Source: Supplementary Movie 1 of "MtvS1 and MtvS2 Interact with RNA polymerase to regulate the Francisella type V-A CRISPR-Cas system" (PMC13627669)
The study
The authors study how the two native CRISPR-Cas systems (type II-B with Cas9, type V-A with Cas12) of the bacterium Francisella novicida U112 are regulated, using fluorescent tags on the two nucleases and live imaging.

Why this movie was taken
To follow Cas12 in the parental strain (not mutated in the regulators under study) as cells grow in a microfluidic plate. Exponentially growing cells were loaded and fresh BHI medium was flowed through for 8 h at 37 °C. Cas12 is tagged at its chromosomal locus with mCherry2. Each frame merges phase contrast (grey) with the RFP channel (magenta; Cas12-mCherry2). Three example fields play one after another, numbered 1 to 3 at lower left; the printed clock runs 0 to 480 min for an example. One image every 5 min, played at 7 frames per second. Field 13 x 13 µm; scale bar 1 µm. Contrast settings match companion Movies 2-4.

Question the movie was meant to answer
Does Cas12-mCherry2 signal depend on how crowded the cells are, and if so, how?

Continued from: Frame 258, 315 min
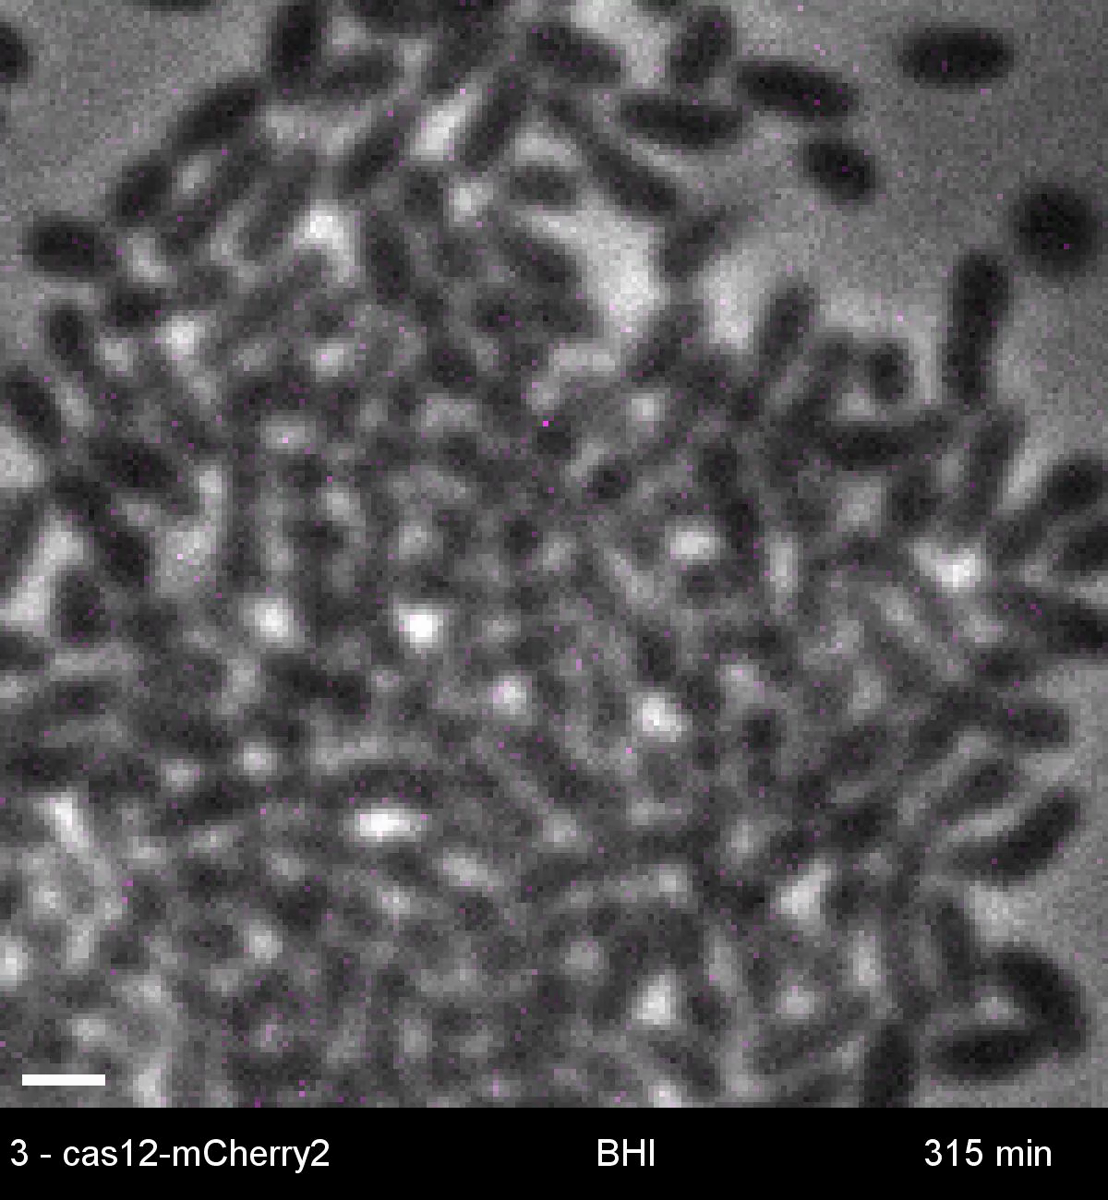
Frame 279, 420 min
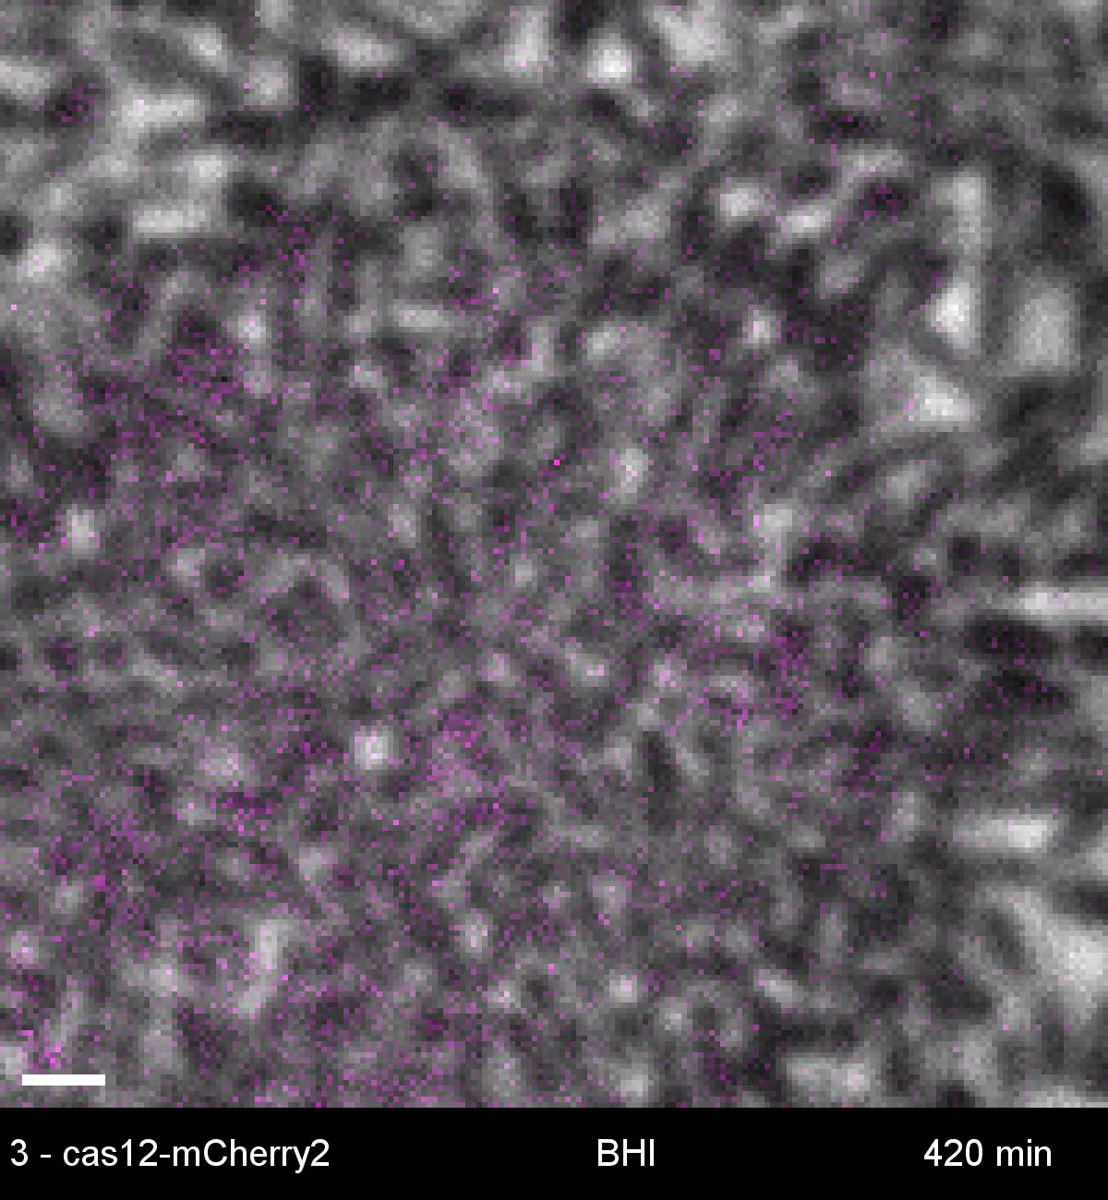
Cas12 is now accumulating in the third population too, and mainly in its packed interior. The cells first keep growing fast: their front fills most of the open medium between 315 and 370 min, and rods on the upper flank line up side by side by 350 min. The slit of medium left beside the round profile then changes little from 385 to 400 min, so expansion there has probably slowed. The round profile stays in place as cells press up to it, again fitting debris or an inactive cell.

Cas12-mCherry2 signal is barely detectable at 350 min, faint over the interior by about 370 min, and clearly stronger by 420 min. This meets the 365–375 min prediction, but elapsed time predicted nearly the same. The spatial contrast is more telling: the upper and outer flanks, enclosed later and still holding gaps, remain dimmer at the same clock time. That favours local, sustained crowding, with lag from synthesis and fluorophore maturation, although stacked cells may exaggerate it.

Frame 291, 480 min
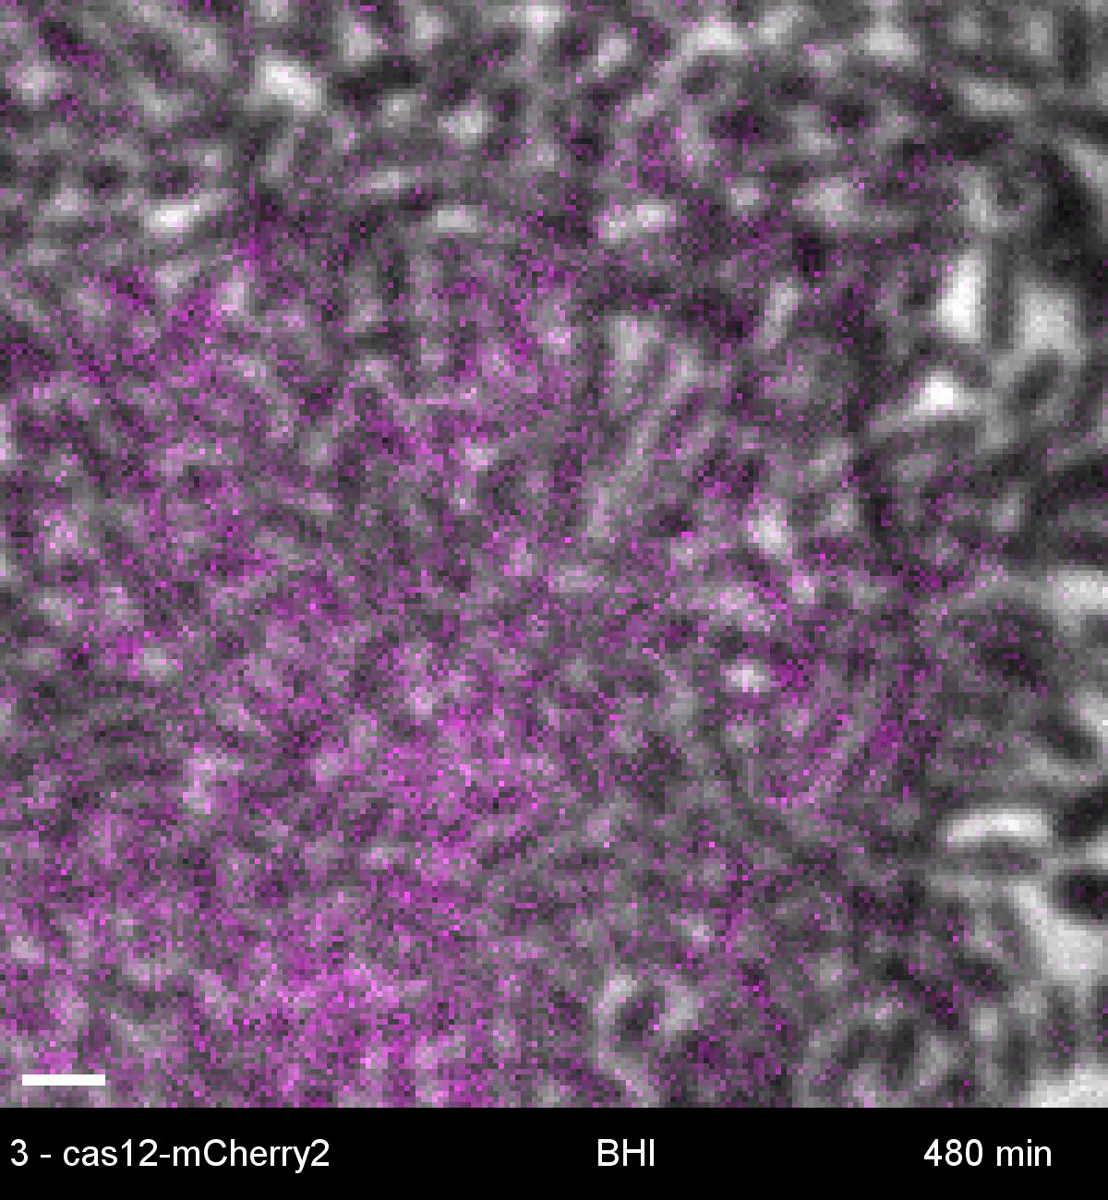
Cas12 accumulates steadily through the packed population, completing the same late response in all three fields. Cas12-mCherry2 signal strengthens at every step from 420 to 480 min, most in the deep interior, and spreads into surrounding cells that were dim at 420 min. The loose outer flank stays darkest and its pockets of medium almost clear, so a uniform rise in background cannot explain this.

Growth has slowed but not stopped: flank cells narrow one pocket by about 460 min, while another slit barely changes. Interior rods align in fan-like and curved bands by 460–480 min, and signal also overlies these bands, so upright stacking is unlikely to be the whole explanation, though hidden layers remain possible.

Across the fields, Cas12 stays undetectable during sparse growth and initial packing, then rises after sustained confinement. Reduced dilution probably helps; added synthesis or slower degradation could too. Whether cells sense a secreted signal, nutrient or oxygen shortage, or slower growth itself remains unresolved.

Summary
*Francisella novicida* keeps Cas12, a nuclease known from other work to use CRISPR guide RNAs to cut foreign DNA, below detection while cells are sparse and growing fast. In all three fields, rods elongate, pinch at mid-cell and double about hourly. Joined daughters hinge at their poles, folding lineages into loose clusters by about 185–210 min. These clusters grow into crowded microcolonies by about 250–290 min and nearly fill the fields by about 340–385 min. Cas12-mCherry2 over packed cells then starts to climb at about 345–360 min in fields 1 and 3 and 365–370 min in the core of field 2, becomes visible 10–20 min later, and rises until 480 min while expansion slows. Loosely packed flanks stay dimmer. Earlier steps in speckle at about 5, 70 and 305 min occur in every field and over empty medium, so they are background.

Level reflects synthesis minus degradation and growth dilution. Slower growth probably lets Cas12 build up, and packed cells probably also make more. In *Serratia*, quorum sensing raises CRISPR-Cas expression at high density, when phage spread is likelier [PMC5179492]; no phage was tested here.

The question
Yes: Cas12-mCherry2 rises with crowding, but late and only after sustained packing. The movie answers this partly: the association is clear and repeats in three fields, but the cause is open. Sparse cells at 0 min and touching cells in field 2 at 210 min lack signal. It appears weakly in packed field 1 at 410 min and is strong in the field 3 interior at 480 min. Dimmer loose flanks at that same time, also in field 2, argue against elapsed time alone. The companion movie of the same strain at low density agrees: its loosely packed cells show only a trace by 480 min, when mean signal here is 5 to 30 times higher. Stacking and autofluorescence are also unlikely to suffice, because crowded mtvS1 nonsense mutants in another companion movie show essentially no signal, although they packed later and their display hides even background speckle. Crowding, slower growth and time in confinement still rise together here, and signal per cell was not measured.

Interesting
First, the medium may matter more than contact. In a companion movie, a few sparse cells given spent overnight medium stop growing, several round up, and some gain Cas12-mCherry2 within about 1–2 h; fresh medium restores growth and the signal fades. Depletion or a secreted product inside the crowd could therefore drive the rise, and some round profiles in packed fields may be cocci, not tilted rods. Confidence is moderate. Spent medium replenished with nutrients, or fractionated, would separate shortage from signal.

Second, growth and Cas12 are not tightly coupled. Two flank rods in field 2 barely lengthen from 395 to 480 min yet stay dim, and in field 1 the signal starts climbing some 20–30 min before packed cells stop shifting. Packed cells may thus add synthesis. Confidence is low to moderate, because movement is not growth and maturation adds delay. A constitutive mCherry2 control would test dilution.

Third, signal is patchy, yet the deep interior brightens most. Some cell-wide patches in fields 1 and 2 stay put and intensify, so cells may differ in Cas12 or stack locally. Because mCherry2 needs oxygen to mature, severe, early anoxia is unlikely, but milder shortage remains possible. Confocal imaging of one-cell-deep chambers and an oxygen sensor would help.

